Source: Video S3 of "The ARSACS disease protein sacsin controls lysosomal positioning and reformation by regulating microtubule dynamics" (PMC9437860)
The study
ARSACS is a recessive ataxia caused by mutations in SACS, the gene encoding the very large protein sacsin. The authors remove or reduce sacsin in HeLa cells and in rodent neurons, and use patient fibroblasts, to ask what the protein does for organelles and the cytoskeleton.

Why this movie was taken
It is the knockdown condition of the neuron experiments; a separate movie shows neurons given a control shRNAmiR. Cultured rat cortical neurons were transduced with lentivirus carrying an shRNAmiR against sacsin and labelled live with LysoTracker, a dye that marks acidic organelles, used here for lysosomes. Single panel, shown in inverted grey, so darker means more LysoTracker signal. Frames were taken at 60 per min (1 s apart); the printed clock, read as min:s, runs from 00:00 to 02:30. Scale bar 10 µm. Nothing in the frames names the treatment; the identification rests on the caption and file order.

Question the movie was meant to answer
How do LysoTracker-labelled lysosomes behave over time in neurons with reduced sacsin?

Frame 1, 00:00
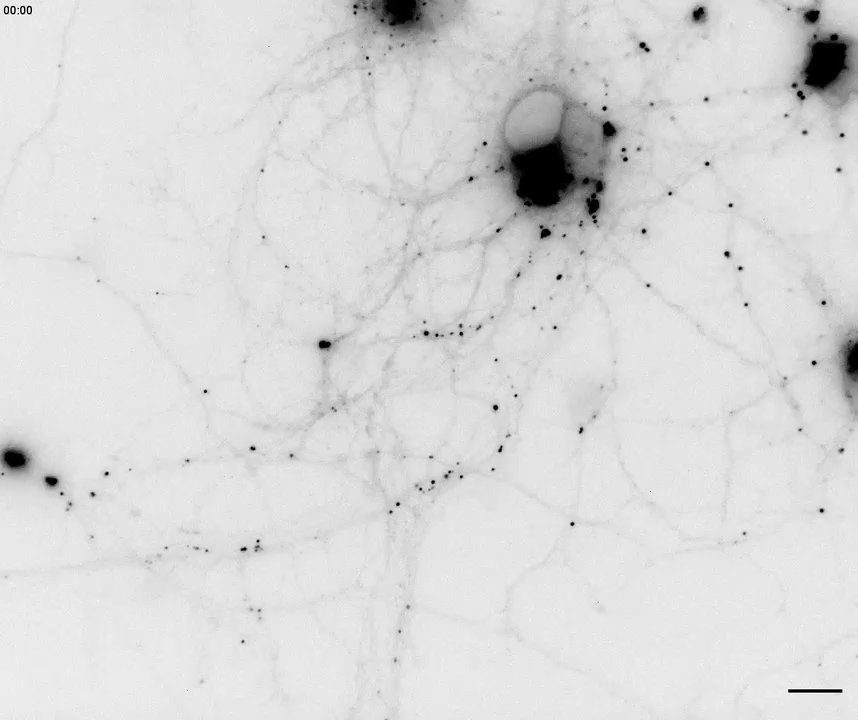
Cultured rat cortical neurons, depleted of sacsin according to the caption, carry their acidic organelles in two pools: a dense one in the cell body and a sparse one spread along the neurites. LysoTracker is a weak base trapped by protonation, so it reports the low pH maintained by the V-ATPase; besides lysosomes it also marks late endosomes and acidified autophagic organelles. In the central soma, these organelles pack into one mass beside two pale, dye-excluding ovals, probably nuclei of adjacent or overlapping cells. The mass is too intense to resolve individual lysosomes. Smaller clusters flank it, while discrete puncta lie along the thin processes, widely spaced in some and in close rows in others.

In neurons generally, kinesins carry such organelles outward along axonal microtubules and dynein brings them back toward the soma, where degradative capacity is highest; many pause between runs. Sacsin is a giant protein with chaperone-related domains, and its loss is known to disturb intermediate filaments, including neurofilaments, which could plausibly hinder traffic. The one-second sampling will test whether these puncta run, pause or stay put. The organelles are acidic and present far from the soma, but one frame cannot distinguish moving from parked ones, nor show whether the perinuclear crowding is abnormal without the control.

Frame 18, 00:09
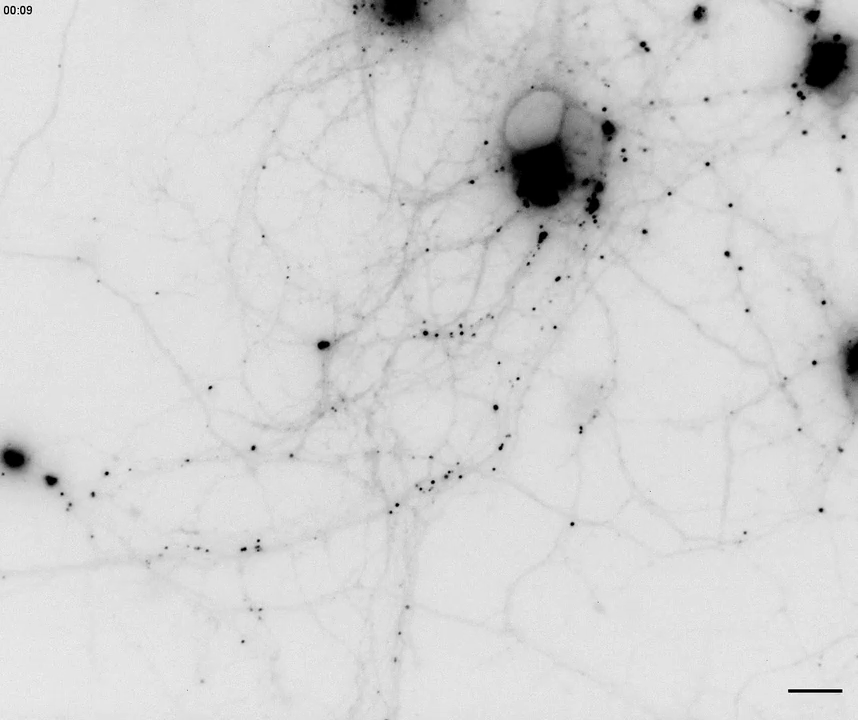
Long-range transport still operates in these neurons, although over these nine seconds most acidic organelles stay parked. One LysoTracker punctum, on a neurite running to the lower side of the central soma, travels about 10 µm toward that cell body. It advances, pauses briefly, then resumes, averaging roughly 1 µm/s by the printed clock. That speed, with a consistent direction along the process, fits motor-driven movement along microtubules rather than diffusion. If the neurite belongs to this soma, the run is retrograde. Dynein would be the likely motor in an axon, but dendritic microtubules have mixed polarity, so kinesin is possible there.

The cluster just below the soma is mobile too: it swings about 2 µm to one side, slightly nearer the cell body, by 00:06, then returns and ends stretched along its process, as if motors of both directions engage it. On a curved neurite that appears to come from a neighbouring soma, a small punctum starts moving outward after 00:06. The rows farther out barely move. They may be docked, pausing or obstructed; pausing is common in healthy neurons too, so this immobility cannot yet be attributed to sacsin loss.

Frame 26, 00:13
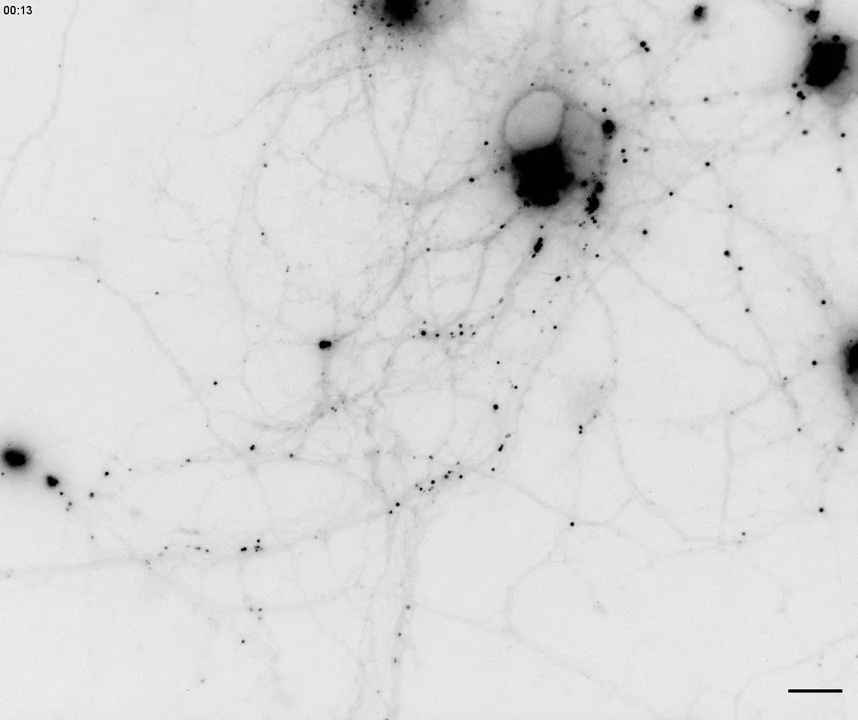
The organelle cluster just below the central soma moves outward as a group, which clarifies the stretching noted before. It lengthens along its process, then its bulk shifts toward the far end, ending about 2 µm farther from the cell body in four seconds. Nearby parked puncta hold their places, so neither stage drift nor a sliding neurite explains the shift. Kinesin pulling on the leading organelles, with linked neighbours following, is a plausible cause, though dynein could do this on minus-end-out microtubules in a dendrite. The cluster has not visibly split.

Elsewhere, a small LysoTracker punctum on the curved neurite continues away from the neighbouring soma, covering another 3 µm by 00:12 and completing a run of nearly 7 µm, before it stalls. One isolated punctum on a distant neurite steps a little over 1 µm within about two seconds and then stops, and a few near the soma shift by about 1 µm or less. Most rows remain parked. Motors can therefore still move some acidic organelles outward as well as inward in these neurons, in interrupted bouts; whether sacsin loss shortens them needs the control.

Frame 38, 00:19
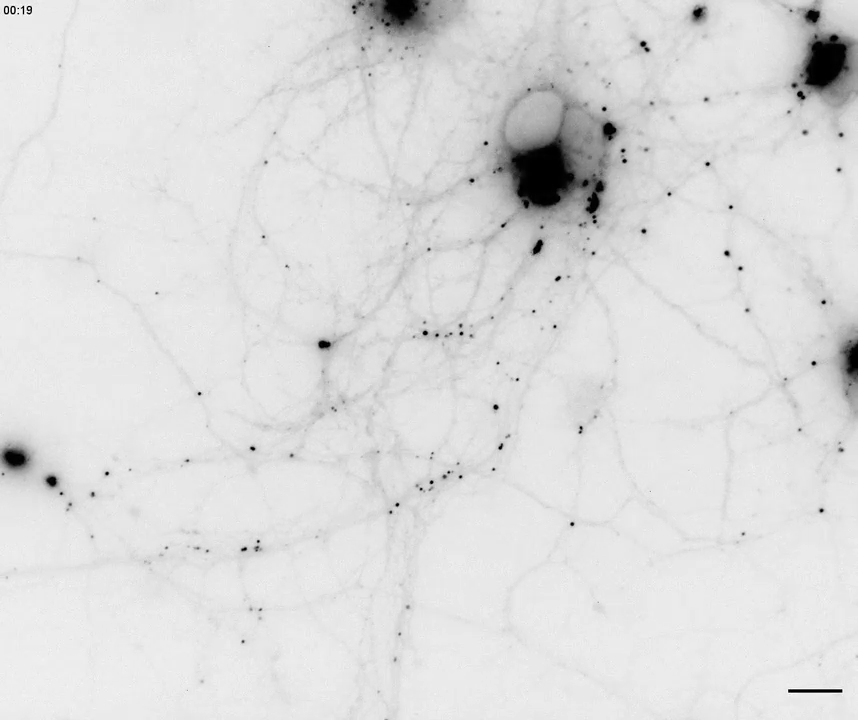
Transport continues as brief bursts: most acidic organelles stay parked while a few move a short way. The clearest mover is an isolated LysoTracker punctum in the sparse neurite network far from the central soma. It waits about two seconds, covers roughly 3–4 µm in the next two, then stops where its path meets a faint neurite. That speed, near 2 µm/s, and the abrupt start and stop fit a motor run better than diffusion. A thin process too faint to resolve may have carried it. Its polarity is unknown, so the motor cannot be named. Stopping near the apparent crossing might reflect a microtubule end or a docking site, but one stop cannot show this.

The cluster just below the soma makes no further net advance and looks more compact, as if its members have drawn together again, so its outward shift was also a short bout. A few other puncta move about 1–1.5 µm, and the rows farther out hold their places. Such stop-and-go movement is also normal in healthy neurons.

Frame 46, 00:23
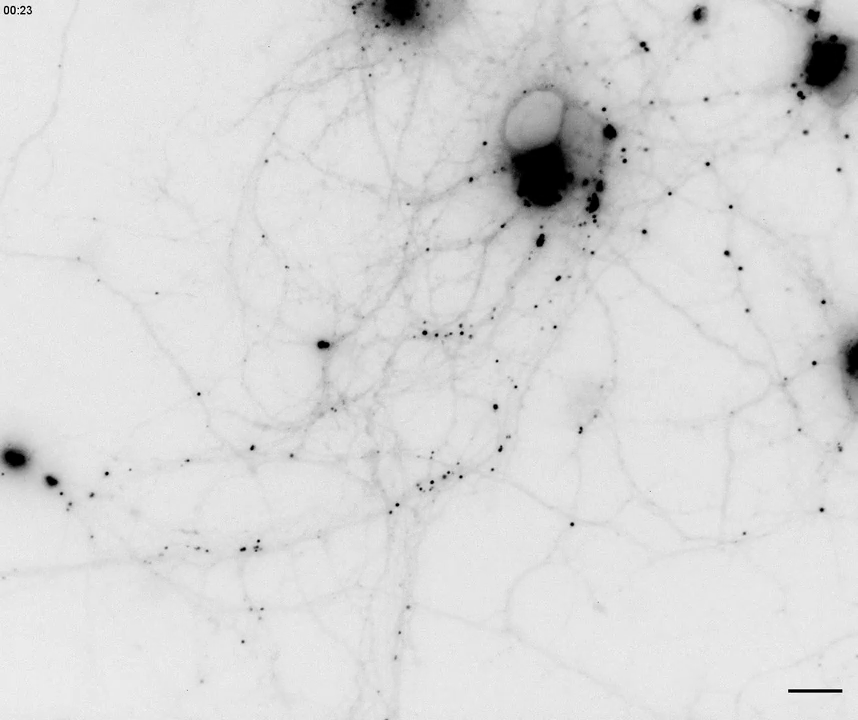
The organelle cluster just below the central soma now reverses, drifting back by a little over 1 µm toward the cell body, mostly in the last second or two, and recovering part of its earlier outward shift. Neighbouring puncta largely hold their positions, so the neurite itself has not slid. Reversal suggests that the cluster is engaged by opposing motors, probably kinesin and dynein, with the balance tipping between them. Elastic recoil of a tethered cluster could also pull it back.

On the same side of the soma, a small punctum steps about 1 µm toward the cell body within a second and then stops. Another, near a neighbouring soma, makes a similar short step. No long run appears, and the rows farther out stay parked. Back-and-forth movement with little net progress is common for lysosomes in healthy neurons too, so it does not yet reveal an effect of sacsin loss.

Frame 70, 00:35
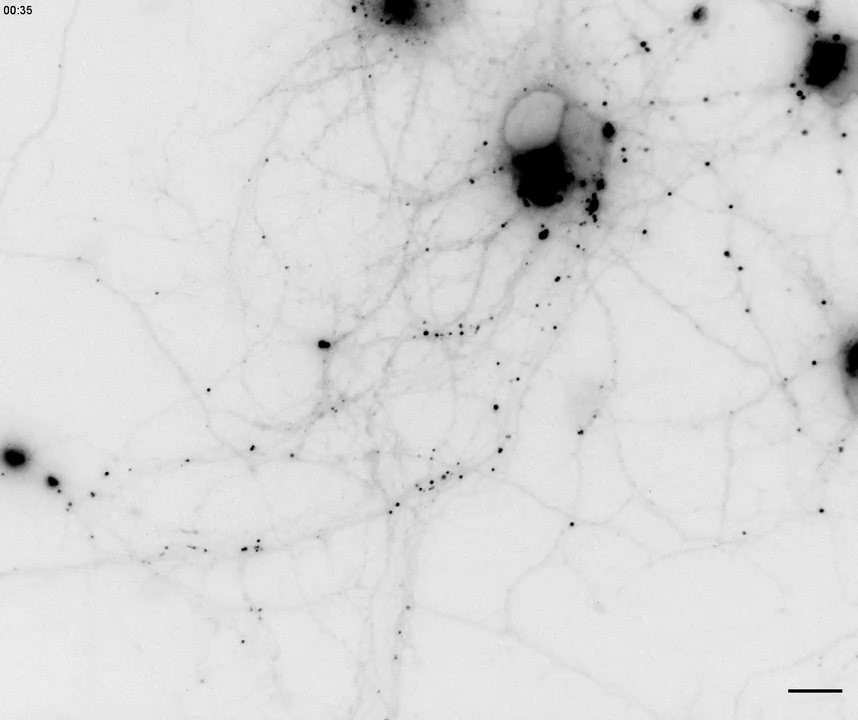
Motors drive a clear outward run here while the central cluster gains ground in the opposite direction. On the curved neurite, a LysoTracker punctum that had stalled sets off at 00:25 and moves about 8 µm away from the neighbouring soma by 00:29, near 2 µm/s, then holds. If that soma owns the neurite this is outward transport, with kinesin the likely motor in an axon.

The cluster just below the central soma creeps outward by about 1 µm, holds, then returns a little over 2 µm toward the cell body, mostly around 00:32, and ends rounder. Moving farther in than its position at 00:23 argues against simple recoil to that position, though not against a tether nearer the soma. The punctum that ran in at the start advances another 3 µm in stages by 00:32.

The isolated punctum that earlier stopped near a faint neurite sits almost still for about ten seconds, then moves roughly 2 µm in the last two. Its stop was therefore a pause rather than permanent capture. Most rows farther out stay parked, so motility remains intermittent, and the control is still needed to judge sacsin's contribution.

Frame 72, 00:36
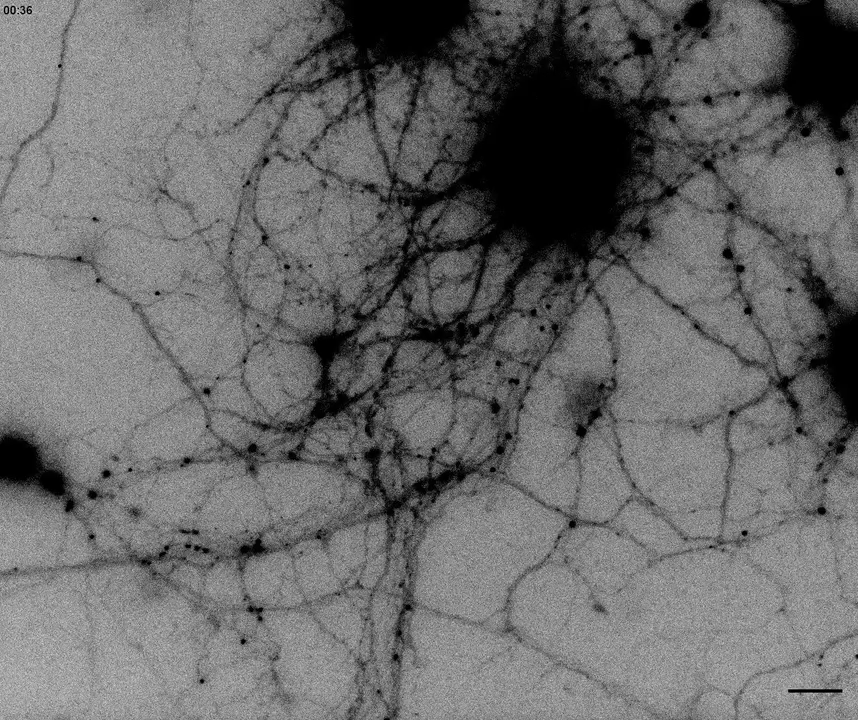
The acidic organelles mostly hold position over this second. The abrupt darkening is not a wave of acidification, because cell-free areas darken and turn grainy along with every neurite, as expected from a dim exposure or changed display scaling. The clipping hides the nuclei and the shuttling cluster below the central soma, so nothing can be said about them here.

The stretch does expose faint signal along nearly continuous neurites, possibly from diffuse dye, autofluorescence or small, weakly acidic vesicles. Several apparently isolated puncta now lie on thin processes, including one at a neurite junction, which supports microtubule-guided transport; a few still have no visible process.

Among the puncta below the soma, three keep their places, while one neighbour moves a little over 1 µm away from the cell body, probably in a short motor-driven step. This contrast between one mover and parked neighbours fits the intermittent motility already seen.

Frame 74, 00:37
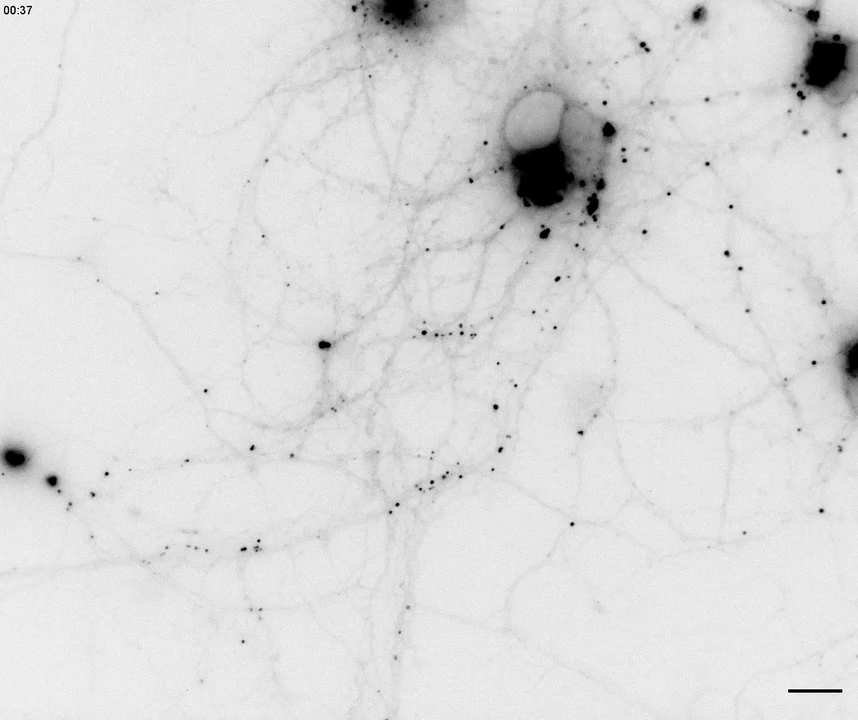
Most acidic organelles hold their places, and the previous darkening is confirmed as an exposure or display change rather than biology. Contrast recovers within one second across cells and empty background alike, and the perinuclear mass, both pale nuclear ovals and the rows along the neurites reappear intact. The somatic pool therefore shows no sign of losing its acidity or dispersing.

One organelle is nevertheless running: a LysoTracker punctum on a branching neurite in the sparse network covers about 3.5 µm in this second, leaving behind a fainter parked spot that it had overlapped. Such a fast, straight step is motor-driven, and it shows that a motor can engage abruptly beside an organelle that stays put.

The cluster just below the central soma is resolvable again and compact, close to the main mass, but its movement during the obscured second cannot be reconstructed. Farther out, a faint punctum shifts slightly less than 1 µm away from the soma, probably continuing a short run, while three surrounding puncta stay put. Acidic organelles remain intermittently mobile, which alone reveals no effect of sacsin loss.

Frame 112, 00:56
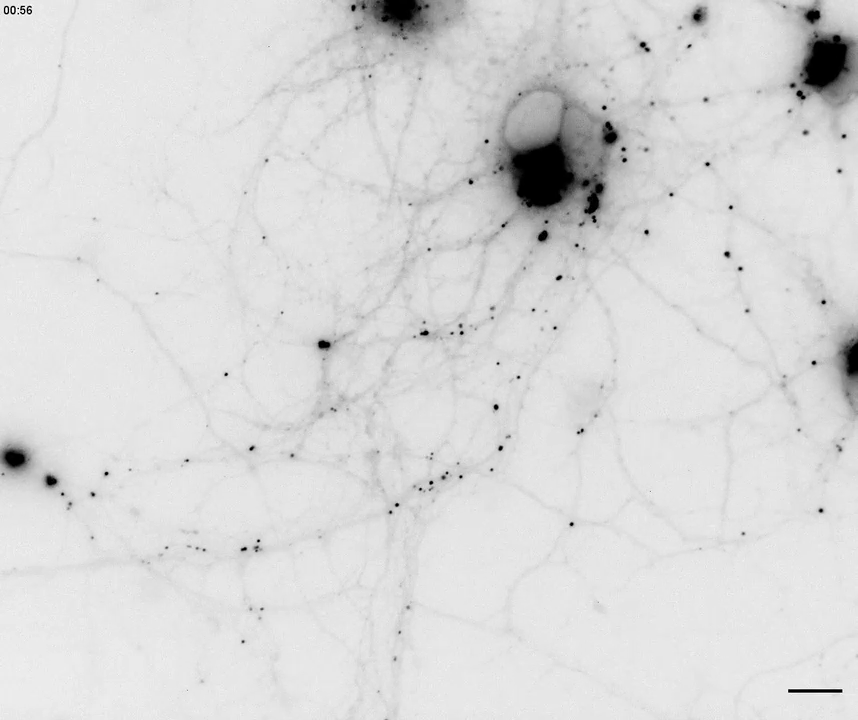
The neurons send an acidic organelle on a long outward run. A LysoTracker punctum emerges beside the flanking clusters of the central somata at 00:43 and travels about 27 µm along one neurite away from them by the end of the interval, near 2 µm/s and without a reversal. It passes parked puncta that do not move, so their parking does not block neighbouring tracks. If the neurite is an axon of one of these cells, kinesin is the likely motor.

An isolated punctum on the distant network, probably the one followed earlier, instead shuttles along one path. It slips back slightly, advances 3–4 µm by 00:46, returns by 00:49, then advances nearly 5 µm in the last three seconds. Repeated reversals fit kinesin and dynein alternating, although polarity is unknown.

The cluster just below the central soma oscillates by 1–1.5 µm without net progress, and the one beside the second nucleus resolves into a larger body and smaller members from 00:46. In the row midway out, one member joins the compact body by 00:50, and another leaves the soma-facing end after 00:53 and moves 4–5 µm nearer the soma. Most others stay put.

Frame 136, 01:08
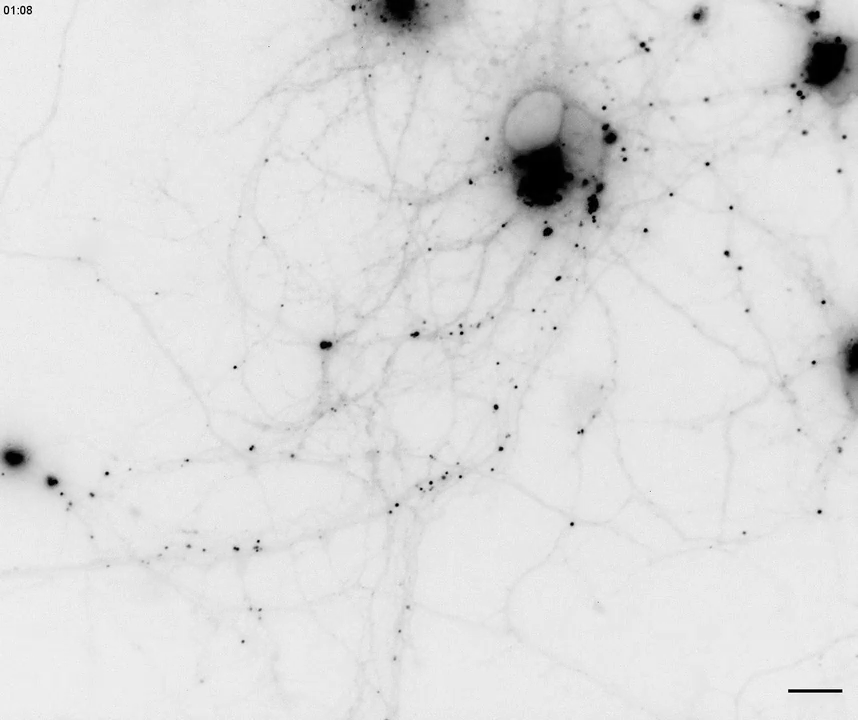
Long outward transport and local shuttling run side by side. The LysoTracker punctum that left the central somata keeps going and reaches the edge of the field by about 01:02, having covered well over 30 µm. On the curved neurite another punctum advances about 5 µm farther from the neighbouring soma by 01:04. These organelles move progressively, with motors of one direction in control for many seconds.

The cluster just below the central soma behaves differently, much like an inchworm. It stays rounded until about 01:02, elongates along its process through 01:06 and then compacts again about 1 µm closer to the cell body. Its leading members were probably pulled inward while the rear lagged and then caught up, so the linkage between them appears elastic.

The compact body in the row midway out creeps 1.5–2 µm away from the soma after 01:00, averaging only 0.3 µm/s, as if motors are opposed or repeatedly stalling; its close neighbours stay put. The isolated shuttler slips back almost 3 µm by 01:01, advances about 5 µm by 01:04, then drifts partly back. Most others remain parked, and only the control can show whether this differs with normal sacsin.

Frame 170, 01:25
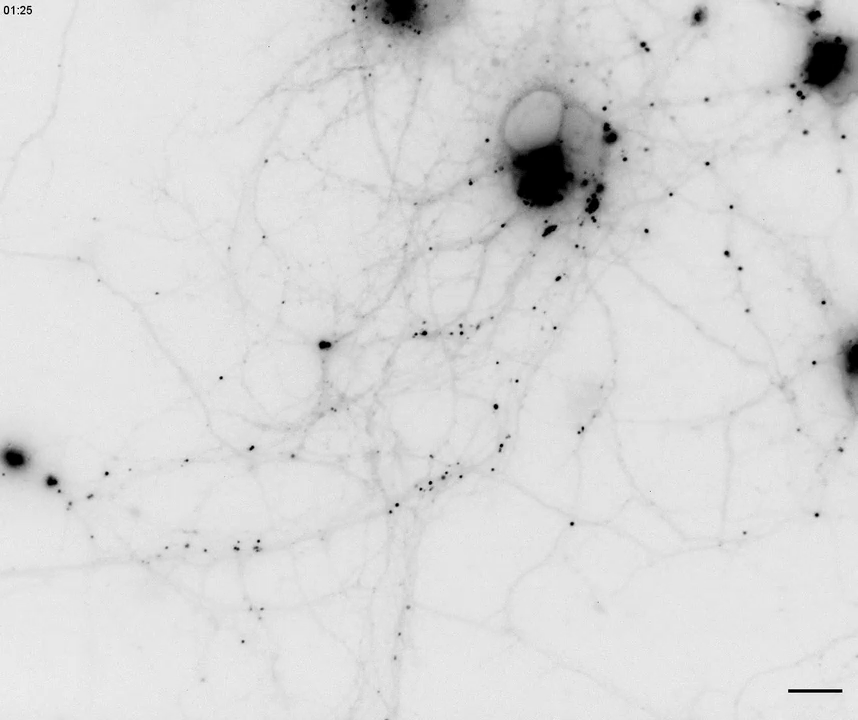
A neuron now delivers an acidic organelle over a long distance: a LysoTracker punctum on the long lower neurite bundle travels about 25 µm toward the central soma's side of the field. It covers 10 µm by 01:12, slows for about four seconds, then runs another 12 µm by 01:20, at 2–3 µm/s, before lingering beside a parked organelle. It passes other parked organelles on the same bundle, which stay put, so the track is open and parking there reflects the organelles themselves or their anchors. The direction suggests dynein if the bundle is axonal, but its polarity is unknown.

Elsewhere movement is local. The compact body in the row midway out undoes its outward creep, moving about 2 µm toward the central soma by 01:13, slipping back and partly recovering, and fainter puncta appear on its outer side. The isolated shuttler waits until about 01:13, moves roughly 5 µm by 01:20, then drifts back 1–2 µm. The cluster just below the soma stretches obliquely, swinging about 1 µm either way with little net displacement. On the curved neurite, the outward-moving punctum gains about 6 µm more. Most rows stay parked.

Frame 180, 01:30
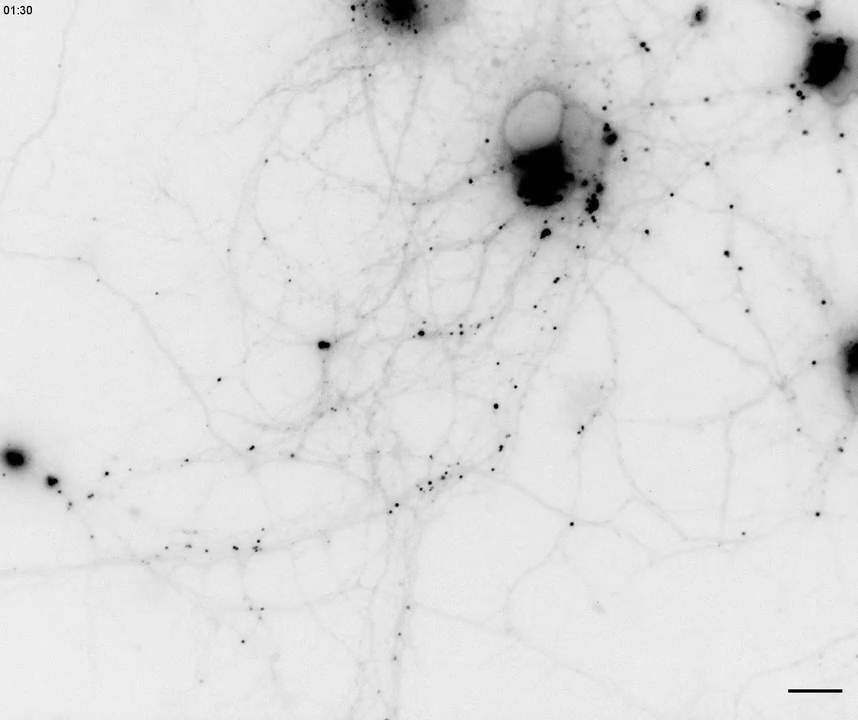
Motor-driven movement continues in two separate organelles while most others hold position over these five seconds. The long-distance traveller on the lower bundle leaves the parked organelle it had paused beside and covers another 5–6 µm toward the central soma's side, mostly after 01:27. On the branching neurite in the sparse network, a different LysoTracker punctum covers about 4 µm, mostly between 01:26 and 01:28, then slows, while the isolated shuttler itself moves by no more than about 2 µm and ends near where it began. Several organelles, not just one, can therefore make bursts.

Neighbouring organelles also join and part. In the row midway out, the compact body and the fainter punctum just outward of it merge into one signal by about 01:27. Their recent separation was therefore short-lived. They may be loosely tethered or simply passing, and overlap at this resolution cannot be taken as fusion.

Closer to the soma, one elongated spot starts to resolve into two by 01:29, just under 1 µm apart, probably because one member was drawn away. The cluster just below the soma becomes more compact again and shifts slightly less than 1 µm.

